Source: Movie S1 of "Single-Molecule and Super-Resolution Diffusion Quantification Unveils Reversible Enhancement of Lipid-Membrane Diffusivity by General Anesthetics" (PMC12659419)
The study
The authors use fluorescence microscopy, including single-molecule imaging, to test whether and how general anesthetics such as chloroform alter the physical properties of model lipid bilayers and of the plasma membranes of live cultured cells.

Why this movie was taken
It looks directly at a cell-free model membrane while an anesthetic is added. The sample is a glass-supported bilayer of the lipid DOPC with 0.1% of the fluorescent lipid TopFluor PC, in PBS. It was prepared to cover the glass only partially: bright areas are bilayer islands. The paper does not name the small speckles in the dark areas between them. Chloroform (nominally 33 mM) is added to the PBS above the bilayer; the printed clock runs from -14.5 s to 91.9 s, with addition taken as 0 s. Single panel, greyscale epifluorescence, 60x water-immersion objective, recorded at 10 frames per second. The scale bar's length is not given in the available text. Focus may have been adjusted during recording.

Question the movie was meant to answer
Does adding chloroform visibly change the bilayer islands, and if so, how and over what time?

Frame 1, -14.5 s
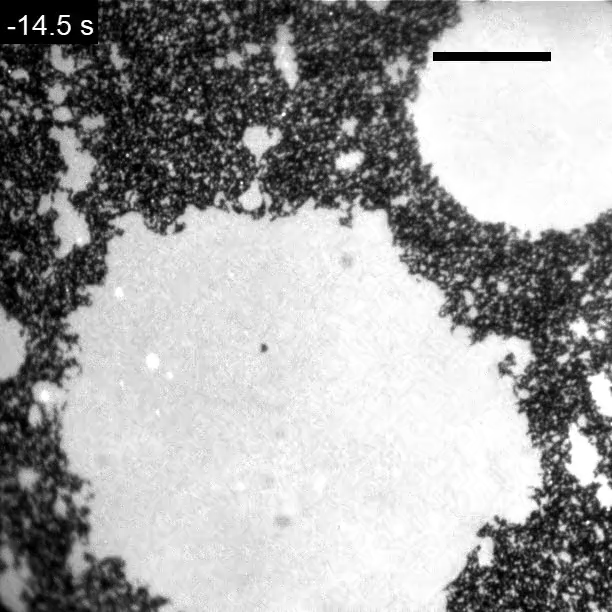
The system is a cell-free membrane: two leaflets of DOPC resting on glass, normally separated from it by a nanometre-thin water film. DOPC's unsaturated chains keep such bilayers fluid at room temperature, so lipids diffuse within each island while the sheet adheres to the glass. Bilayers tear after only a few percent of stretch, so an island's area depends on how many lipids it holds and how much room each takes. At a free edge the lipids must curve over to shield their tails, at an energy cost called line tension, which favours short, smooth borders; adhesion favours spreading, and surface pinning can hold a border in place.

Chloroform is not yet present. It should partition into the bilayer, and the bare glass gives the islands room to respond if it changes lipid packing, edge energy or adhesion.

TopFluor PC marks one large island, part of a rounder neighbour and smaller patches. Nearly even label within the islands fits continuous bilayer, with a few dim spots that may be defects and intense ones that may be attached vesicles or extra lipid. The large island's ragged, notched border suggests pinning. The speckles between islands are probably adsorbed vesicles or tiny patches, a possible lipid reserve. One frame cannot show whether the edges are stationary.

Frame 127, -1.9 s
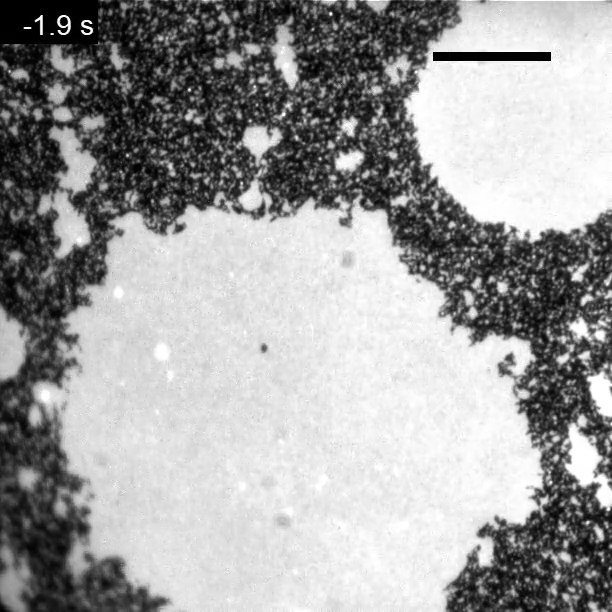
Before chloroform arrives, the membrane is at rest mechanically. Over about 12.6 s the islands keep their borders, down to the individual notches and narrow necks, and the patches and speckles between them stay in place. Fluid lipids can diffuse within an island while its edge stays still, so this is a balance of line tension, adhesion and probably pinning rather than a frozen membrane. The small dark spot inside the large island also persists; if it is a hole, something on the glass probably stops line tension from closing it.

The one clear mover is the largest intense spot on that island, which wanders back and forth and then shifts further in the last couple of seconds, while its small neighbours stay put. This fits a vesicle loosely attached to the bilayer, moved by thermal motion or gentle flow. TopFluor PC dims slightly within the islands without any change in area, most likely from photobleaching. The still borders give a baseline for judging the response to chloroform.

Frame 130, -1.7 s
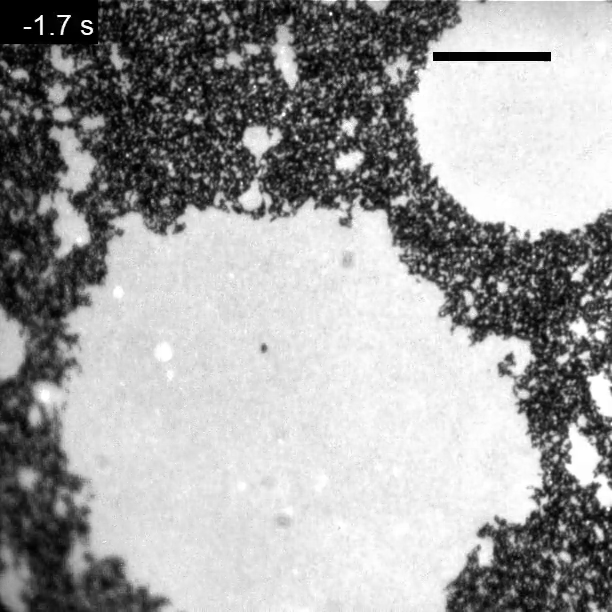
The membrane stays at mechanical rest over these 0.2 s, still before chloroform addition. TopFluor PC shows the same island borders, notches and separate patches, and the small dark spot inside the large island neither opens nor closes, so the baseline balance of adhesion, line tension and pinning holds.

Only the intense spot, probably a loosely held vesicle, moves: it shifts by a small fraction of its own width while the smaller spot beside it stays put. Movement of one object without its neighbour argues against stage drift and fits a tethered vesicle jostled by thermal motion or by slight flow in the buffer. It also looks marginally broader, but a vesicle bobbing through focus could do that, so this is not evidence that it is growing or merging with the bilayer.

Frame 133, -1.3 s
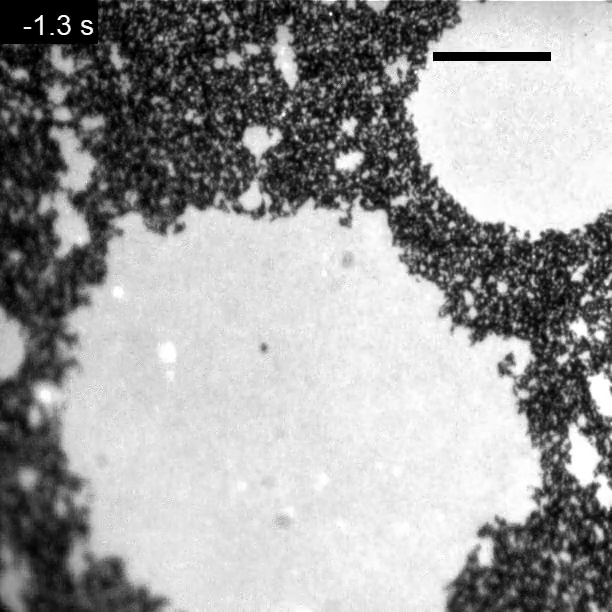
The membrane is still at rest just before chloroform addition. A brief flash at -1.5 s saturates nearly all of the large island and the lipid-poor glass beside it, brightens the remaining gaps less, and is gone 0.2 s later. It is therefore stray light, perhaps from someone reaching in to add the chloroform, not a burst of TopFluor PC or a sudden spread of lipid. Afterwards the islands have the same notches, necks and separate patches, and the small dark spot inside the large island persists, so the balance of adhesion, line tension and pinning is undisturbed.

The probable loose vesicle shifts slightly again and now looks elongated, close to its smaller neighbour. The two remain distinguishable, so this is not evidence of fusion; motion during the exposure or a vesicle tilting on its tether could stretch its outline. The speckles along the large island's left flank look softer while staying in place, which suggests a small focus change, not lipid leaving the glass.

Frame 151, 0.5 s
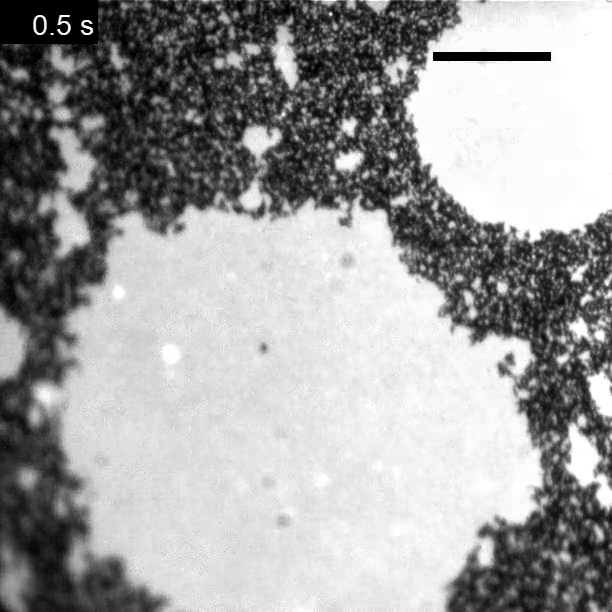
Chloroform has now been added by the clock, but the membrane has not yet clearly responded. Half a second later, the islands keep the same notches, necks and detached patches, and the small dark spot inside the large island is unchanged. Chloroform must first mix down through the PBS. Diffusion alone would take seconds over about 100 µm, though pipetting flow or sinking of this dense liquid could speed it. Partitioning into a bilayer is fast once the molecules arrive, so the still borders probably mean little has reached the glass.

A second flash begins near -0.1 s over the large island's upper left and sweeps across to the rounder island, which is still brightened at 0.5 s without any spreading. This moving patch of light supports stray light during handling, not added lipid. The left flank remains slightly out of focus, so its border is the least certain part of this baseline.

The probable loose vesicle shifts slightly and looks round again, with its smaller neighbour still faintly separate, which supports tilting or motion over fusion.

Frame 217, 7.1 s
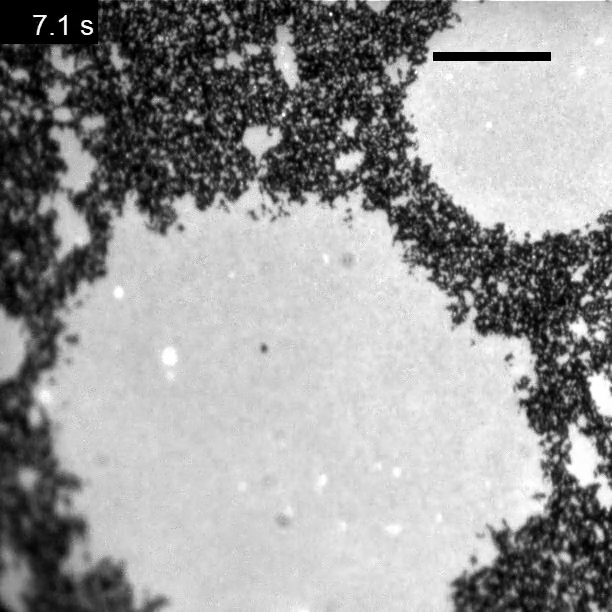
Both islands have begun to spread over the glass, the first visible response after chloroform addition. Their borders start to creep outward at about 1.5-2 s and advance fastest between about 2 and 5 s. By 7.1 s each has gained about 6% in area. The rounder island's edge moves only about half as far, but it is the smaller sheet, so the same fractional growth needs a smaller advance. The large island absorbs the small patch just beyond its upper edge and another at its lower right, and its notches close into dark specks left behind the front, probably stubborn surface sites or trapped deposits.

The delay fits chloroform mixing down to the glass. It probably inserts among the DOPC lipids, giving each more room, so adhesion can pull the sheet outward. Equal fractional growth of two islands favours a change throughout the membrane. Lower line tension or lipid taken up from the speckles could still contribute. The front stays ragged, so spreading outweighs edge smoothing.

TopFluor PC also dims faster as the borders move, by about 6% in these seconds against about 1% in the ten before addition. That is what the same dye spread over more area would give, although chloroform dimming the dye itself is not excluded.

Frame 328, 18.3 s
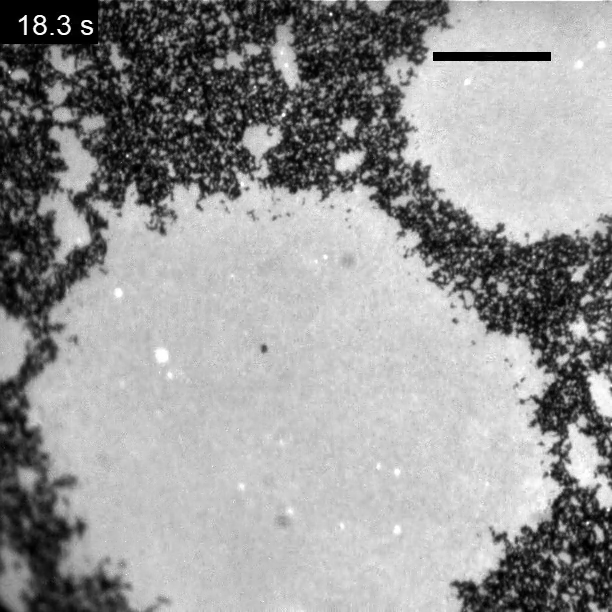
Both islands keep spreading, but not steadily. Growth slows between about 7 and 12 s, then picks up again, so that by 18.3 s each island has gained roughly 11-12% of its starting area. The renewed advance appears in both islands at once, which points to a shared cause, probably more chloroform reaching the glass as the buffer mixes, rather than release of one pinned edge. TopFluor PC within the islands dims by about another 6%, in step with the added area, again as expected if existing lipid is being spread out.

The large island's front advances toward the rounder island and narrows the gap to its left-hand neighbour. Notches pinch off into dark specks, most of which then shrink or fill. So many of these sites only delay the front, whereas the central dark spot persists. Many small detached patches barely move, as expected if each edge shifts in proportion to the patch's size. The speckles thin out only where the front passes, so some could still be incorporated there as extra lipid.

The probable loose vesicle has swung clear of its neighbour, so they have not fused. Two other bright spots on the large island vanish between 15.9 and 16.7 s, by detachment or merging, and one on the rounder island shifts, possibly with flow.

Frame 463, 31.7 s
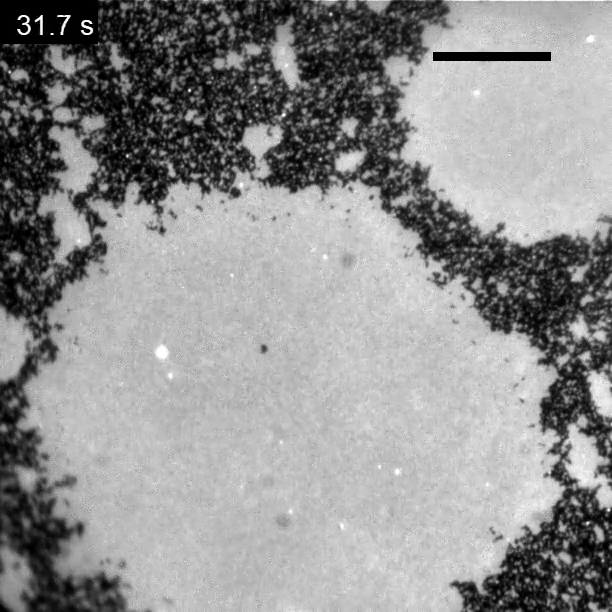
The islands finish their first phase of spreading and then pause. Growth continues to about 23-24 s, when both islands stand roughly 13-15% above their starting area, and from there to 31.7 s neither gains more than about half a percent. On the large island the late gains lie on the flank facing the rounder island and on the right, where remaining projections of uncovered glass break into specks.

The two islands stop together, and TopFluor PC stops its faster dimming at the same time. A shared limit, probably a steady chloroform level near the glass, explains this more simply than pinning or lipid shortage at individual edges. Plenty of speckles still touch the stalled front, which argues against uptake of speckle lipid as the main driver. The central dark spot has not closed, so that site still resists coverage.

Bright spots keep disappearing: two on the large island, one at about 23 s and one between 24.9 and 26.5 s, and two on the rounder island, one just after 18.3 s and one by 25 s. They are probably vesicles that detached or fused; fusion would supply lipid, but no spreading patch of dye is caught to show it. The largest vesicle remains beside its neighbour, so loss is selective.

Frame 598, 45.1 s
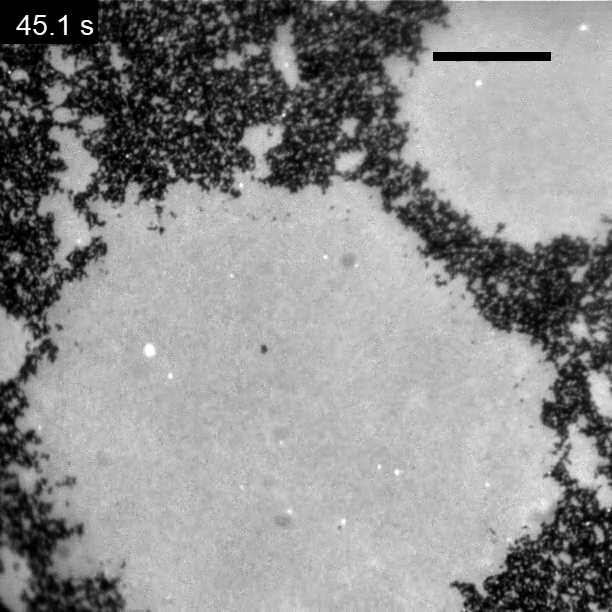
After the pause the islands start to creep outward again. Both borders hold until about 34 s and then advance slowly together, so that by 45.1 s each has reached roughly 17% above its starting area, several times slower than in the first phase. TopFluor PC shows the front gaining a little on most flanks, specks of uncovered glass shrinking or filling along the right flank and just inside the upper border, and, from about 38 s, a channel of membrane opening into the patch at the large island's upper left. The gap to the left-hand neighbour narrows to a thin, broken strip; this does not yet show that the two have joined.

A simultaneous restart in two separate islands again suggests a shared drive, probably a slow further rise of chloroform at the glass, although slow release of pinned edges could set the pace locally. The central dark spot persists.

The largest probable vesicle moves farther from its stationary neighbour, and two bright spots on the rounder island shift by more than its border does, so these objects are moving over the membrane rather than with it.

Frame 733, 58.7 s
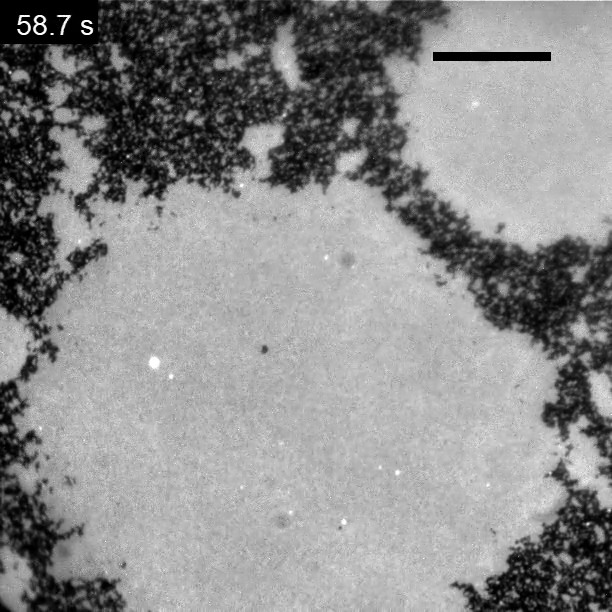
The islands are still creeping outward, but more and more slowly: over these 13.6 s the large island gains about 2% of its starting area and the rounder one about 3%. Much of the visible change on the large island is merging and healing. It joins the small patch beyond its upper edge and the larger patch beyond its right flank at about 45-55 s, the passage into the patch at its upper left widens, and specks inside the upper border shrink or fill. The uncovered strip facing the left-hand neighbour lies in pieces with labelled membrane between them, so the two have probably begun to join. Merging and healing remove costly free edge and need very little lipid, so a small advance is enough to set them off. The central dark spot still does not close, and the area already gained is not lost.

Two more bright spots vanish, one on the rounder island by 51.9 s and one on the large island by 54.3 s, by detachment or fusion. The largest probable vesicle drifts back toward its neighbour, out of step with a wandering spot on the rounder island, which favours individual tethered motion over shared steady flow.

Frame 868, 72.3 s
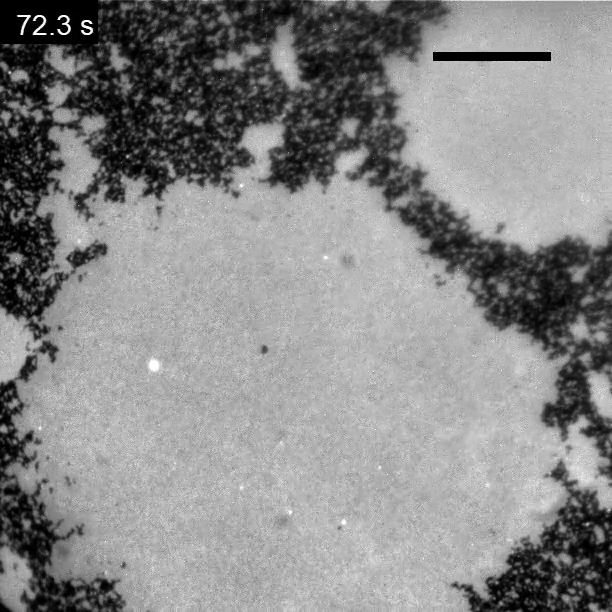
The islands are close to a new mechanical balance: each gains only about 1% of its starting area over these 13.6 s, and the clearest membrane change is slow healing as the last small specks behind the large island's upper border fade. The labelled bridges to the left-hand neighbour brighten a little, which supports joining, while the strips of uncovered glass between them and the central dark spot persist, so probably only weakly pinned defects still close. Neither island retreats, so the expanded state holds for more than a minute after addition.

Attached objects keep changing while the borders hardly move. A spot on the rounder island wanders and vanishes between 63.1 and 65.5 s, one low on the large island abruptly loses about half its signal near 63 s and then fades, and the largest vesicle's stationary neighbour vanishes after 69.9 s. The large vesicle was still clearly separate then, so a merger between them is unlikely; the neighbour probably detached or fused with the bilayer. These losses trigger no renewed spreading, and such tiny vesicles could supply little area, which argues against vesicle fusion as the main source of growth.

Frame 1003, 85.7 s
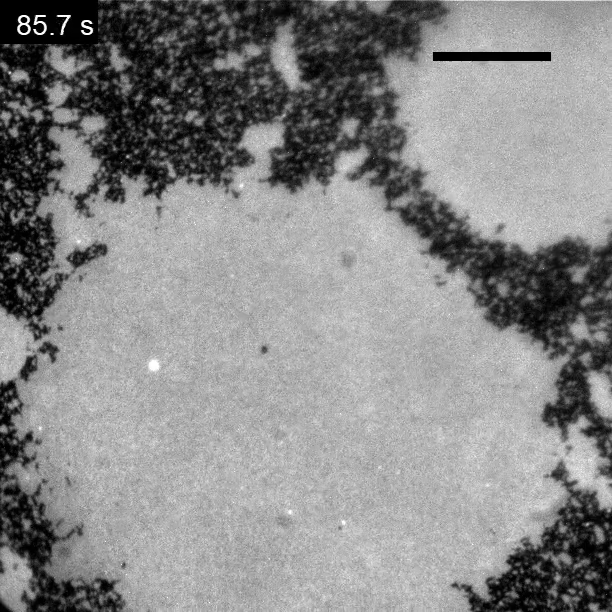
The membrane has settled into its expanded state: both islands gain their last fraction of a percent by about 75-80 s and then neither advance nor retreat, and even defect healing has nearly stopped. TopFluor PC shows the same strips of uncovered glass near the left-hand neighbour and the same central dark spot. Speckles still touch the stalled front, so the membrane is not visibly drawing on them for further growth.

Holding this area does not prove that chloroform is still in the bilayer, because adhesion and edge pinning could keep a spread sheet in place even if some evaporated.

The bright spot near the large island's upper right disappears between 74.5 and 76.7 s, probably by detachment or fusion. Two fainter spots lower down instead dim in place over several seconds, more like bleaching or slow lipid exchange with the bilayer. The largest vesicle only jitters around one position, which supports a tether.

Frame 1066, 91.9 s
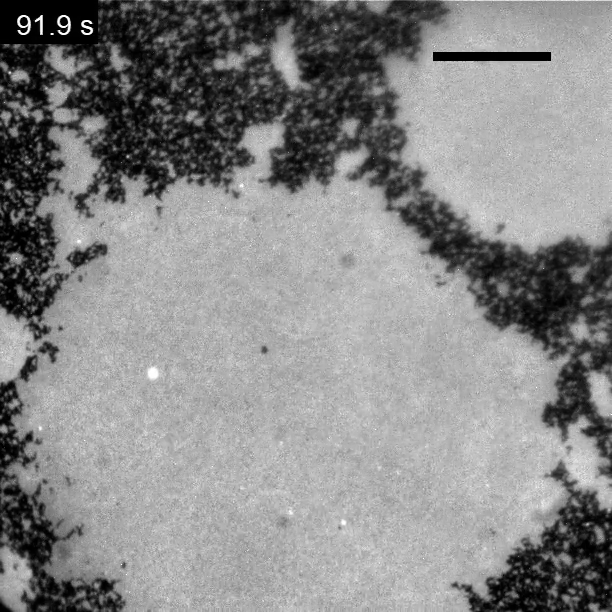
The membrane ends the movie at rest in its expanded state. Over these last 6.2 s the large island's border, the uncovered strips near its left-hand neighbour and the central dark spot do not change, and neither does the rounder island. No further bright spots clearly vanish. The largest probable vesicle drifts for about 3 s, then turns partly back, as expected for a loosely tethered object in thermal motion rather than one carried by steady flow.

Across the movie, both islands were still before chloroform, began spreading about 1.5-2 s after addition, paused together from about 24 to 34 s, crept on to about 60-75 s and did not retreat. Each ends roughly 20-25% larger. The shared timing and similar fractional growth fit chloroform making room among the DOPC lipids throughout each sheet, with adhesion spreading the enlarged membrane until tension and edge pinning balance it. The borders alone cannot separate that from lower line tension or stronger adhesion, and without a chloroform-free addition here, a contribution from mixing is not excluded.

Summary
DOPC islands adhere to glass as fluid sheets. Adhesion pulls their edges outward, while membrane tension, line tension and pinning resist. From -14.5 s to just after addition the islands kept every notch, so these forces were balanced. Both islands began creeping at about 1.5-2 s, a delay that fits chloroform mixing down to the glass, and spread in stages: fast at 2-5 s, slower until about 12 s, faster again to about 20 s, then a near-complete pause from about 24 to 34 s and a slower second creep that died away by about 60-75 s. There was no retreat through 91.9 s. Notches left behind the front broke into specks that mostly filled, and the large island joined several nearby patches.

The rounder island's edge moved about half as far or less, but it is a smaller sheet, and its fractional gain matched the large island's. Chloroform probably makes room among the lipids of both sheets, and adhesion spreads the enlarged membrane. TopFluor PC dimmed slowly before addition but several times faster while the islands spread, and this fast dimming stopped when they paused, as expected if the same dye is spread over more area.

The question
Yes: after chloroform addition, the islands expand over the glass, each by roughly 20-25% in area. The movie answers clearly whether, how and when their outlines change, but only partly whether chloroform is the cause. The frames at -14.5 and -1.3 s give the still baseline, 7.1 and 18.3 s show spreading, 31.7 s the pause, and 58.7 and 91.9 s the later creep and stable expanded state. Onset is about 1.5-2 s, and about 60-70% of the gain comes by 24 s. Timing strongly favours chloroform. The paper's companion movie of a bilayer covering all the glass points the same way: tubules rise from it about 2.3 s after chloroform, as if a sheet without free glass sheds its extra area upward. Neither movie has a chloroform-free addition, so mixing is not excluded, and outlines alone cannot exclude changes in line tension or adhesion.

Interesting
First, the large island gains about 21% without merged patches, or about 25% with them. Lipid membranes rupture at about 2-4% elastic strain (PMC8564416), so stretch alone cannot explain this. In simulated DOPC bilayers, high chloroform loads raise area per lipid by about 15-30% without thinning the membrane (PMC3534722), so inserted chloroform could account for all of it. By 24 s the islands had dimmed about 16% for a gain of about 15%, which argues against absorbed speckle lipid, expected to bring its own dye, as the main source. I am moderately sure, because bleaching, display scaling or chloroform acting on the dye could contribute. Labelling speckles and islands with different dyes would test it.

Second, two separate islands start, pause and restart together. That points to a shared drive, probably the chloroform level at the glass rising in steps as it mixes, rather than to edges unpinning one by one. The shared timing is clear, its cause uncertain. Uniform perfusion at a fixed concentration should remove the pause.

Third, bright spots, probably vesicles, disappear one by one, some after the front stalls, without visible renewed spreading. Chloroform could loosen or fuse them, but spontaneous loss is possible; I have low confidence. Dequenching dyes would reveal fusion, and PBS-only controls the background loss.

